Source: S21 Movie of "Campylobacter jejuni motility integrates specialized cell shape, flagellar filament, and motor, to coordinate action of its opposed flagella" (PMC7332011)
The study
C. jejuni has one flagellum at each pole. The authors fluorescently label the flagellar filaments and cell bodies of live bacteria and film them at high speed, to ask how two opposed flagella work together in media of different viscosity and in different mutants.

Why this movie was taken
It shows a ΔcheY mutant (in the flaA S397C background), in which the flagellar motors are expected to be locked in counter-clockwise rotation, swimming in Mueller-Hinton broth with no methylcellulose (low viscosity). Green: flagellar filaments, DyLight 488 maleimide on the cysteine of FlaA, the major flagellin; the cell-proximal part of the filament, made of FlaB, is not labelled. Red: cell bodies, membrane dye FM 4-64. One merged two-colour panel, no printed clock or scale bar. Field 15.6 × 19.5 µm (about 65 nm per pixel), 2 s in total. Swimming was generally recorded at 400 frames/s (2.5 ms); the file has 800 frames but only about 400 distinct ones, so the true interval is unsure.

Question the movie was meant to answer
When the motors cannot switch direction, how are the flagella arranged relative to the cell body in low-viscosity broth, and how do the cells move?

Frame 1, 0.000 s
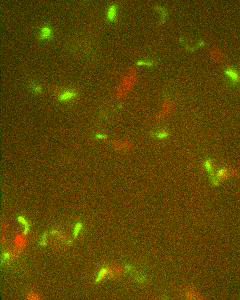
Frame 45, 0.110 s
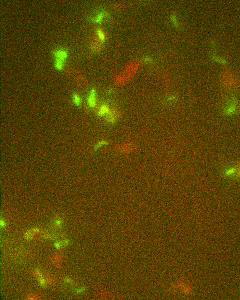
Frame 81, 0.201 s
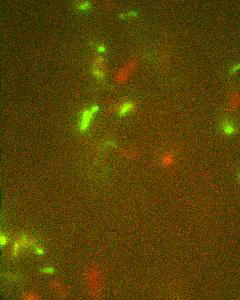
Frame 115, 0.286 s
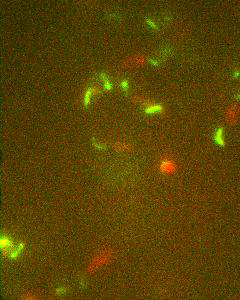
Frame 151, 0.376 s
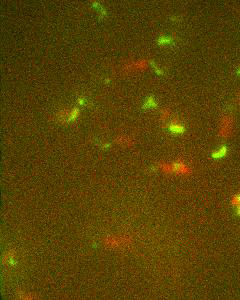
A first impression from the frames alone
A nearly stalled cell pivots clockwise in place, the same sense in which many swimmers curve. Seen: from 0 to about 0.46 s this body's centre moves only about 0.5 µm or less, while its long axis turns from steeply oblique to horizontal, by several tens of degrees. Later, probably the same cell drifts slowly and tilts further the same way (about 1.09-1.54 s), although other cells cross it. The notes recorded near-stall but not this steady rotation. Inference: two opposed filaments with the same handedness, both turning counter-clockwise, cancel in thrust, but near a wall they roll sideways in opposite directions and should add as an in-plane turning torque. Spinning without travelling would be a simple signature of the unwrapped, locked state. It also explains shared steering without needing net swimming or flow.

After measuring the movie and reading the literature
Nearly stalled two-tailed bacteria can spin clockwise
Three slow Campylobacter cells with a tail extended at each end turned clockwise on screen while travelling little, one of them almost two full turns; rolling of the tails against nearby glass is the likely but untested cause.

The question is whether a cell whose two flagella oppose each other, with both motors locked, merely stalls or does something else. In S21 the upper-centre body turns clockwise on screen: from about 57 to about 6 degrees in 0.45 s (-111 deg/s), then more slowly (-33 deg/s) to about -25 degrees by 1.4 s (pictures). Filaments appear intermittently at both poles. The first reader overstated the stillness: the centre moves about 1 um in the first 0.46 s. Alone, this turn is only modestly larger than an estimated rotational diffusion.

Clear turns among S21 tracks are 14 clockwise to 3 counter-clockwise, weakening to 8:2 at one threshold. Tracks are fragments. By cell, only two slow S21 cells turned clockwise, and one, with a single visible filament, ended turning about 55 degrees counter-clockwise.

S8, the other cheY-deletion movie, gives 15 clockwise to 1. A cell with filaments visible at both ends turns about 1.8 revolutions in 1.31 s and ends 0.9 um from its start, which diffusion cannot do. A second doubly extended cell turns 100 degrees in 1.15 s. So all three doubly extended slow cells that I followed turned clockwise, but they were chosen without blinding, and non-turners were not systematically sought. A near-fixed cell with one visible filament also turned clockwise overall, so two extended filaments are not required. The spinner pivots half a micrometre off centre, so a single active filament or a sticky pole remain real rivals. Wild-type S2 was too sparse, with slow tracks leaning the other way; S4, S9 and S16 gave no measurement.

The best account is familiar: a left-handed filament turning counter-clockwise rolls along nearby glass and steers the cell (H. pylori). At opposite poles two such filaments would cancel in thrust and add in yaw. This is untested: height, glass side and filament rotation were not measurable, and there is no paralysed or mid-chamber control. The sign is also a difficulty. The TIRF still looks un-mirrored, so cells on the lower coverslip should turn counter-clockwise on screen; clockwise needs the upper glass, a mirrored movie or a slipping boundary.

The source passages read do not report turning; the authors call the failure of two unwrapped filaments to cancel 'a mystery', and Fig 1 plots only wrapping and speed. H. suis cells with both bundles extended are slow and reorient; what is left as new is a persistent one-handed turn, in three cells. I score it a new case of a known kind.

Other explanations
1. Rotational diffusion. For: the target's ~85 deg in 1.4 s is only about 1.5-2 sigma for a 2 um rod (estimate, D_r ~0.3 rad2/s, not measured here). Against: the S8 spinner and the track bias. About 20% for the target cell, <2% for the spinner.
2. Only one filament active, giving a tight near-wall circle. For: off-centre pivot, residual path speed, CW turning of a one-filament cell. Cannot be excluded; about 30%.
3. One pole partly stuck. For: off-centre pivot. Against: both filaments seen free; pivot drifts 2.6 um/s. About 15-20%.
4. Push from crossing neighbours. Bright cells pass the target around frames 40-115, but it already turns at -120 deg/s [-138,-96] in the first 0.2 s. About 10%.
5. Shared flow, stage or camera rotation. Against: cells move in all directions; one S21 cell turns the other way; a near-fixed S8 cell turned at -39 deg/s while the spinner ran at about -500. <5%.
6. Body roll or tilt read as angle. Explains the wobble, not the cumulative turn.

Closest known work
Nearest opened: PMC6158295 (Helicobacter suis, Sci Rep 2018; passages read): bipolar cells with both bundles extended are slow with large reorientations, and body alignment angle is plotted; it also cites M. magneticum tumbling in place with both flagella as tufts. Same: flagellar state, poor translation, reorientation. Left as new: a persistent one-handed turn, which the passages read did not report.
PMC7834020 (H. pylori, eLife 2021; passages read): left-handed filaments turning CCW near glass drive pushers on CW circles viewed from the bulk fluid. Same wall physics; those cells travel.
Abstract only, not opened: PMC13086583 (torque dipole drives rotation, Nat Phys 2026), which may narrow the novelty of the physics; PMC6356978 (two-flagella swimmer near a surface); PMC4438609 (wall slip sets circling sense).

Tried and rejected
Moment-based angles were noisy when neighbours touched; replaced by a rod-template fit (checks -> 10). A first linker gave 23 CW : 4 CCW but included angle jumps and identity swaps; replaced by a stricter one. At a low threshold the S21 bias weakened (8:2, p=0.11). S2 was too sparse for a wild-type control and its slow tracks lean CCW. A check stopped with an error at S4, so S16 and the mirrored-image check were never measured. No systematic search was made for doubly extended cells that do not turn.

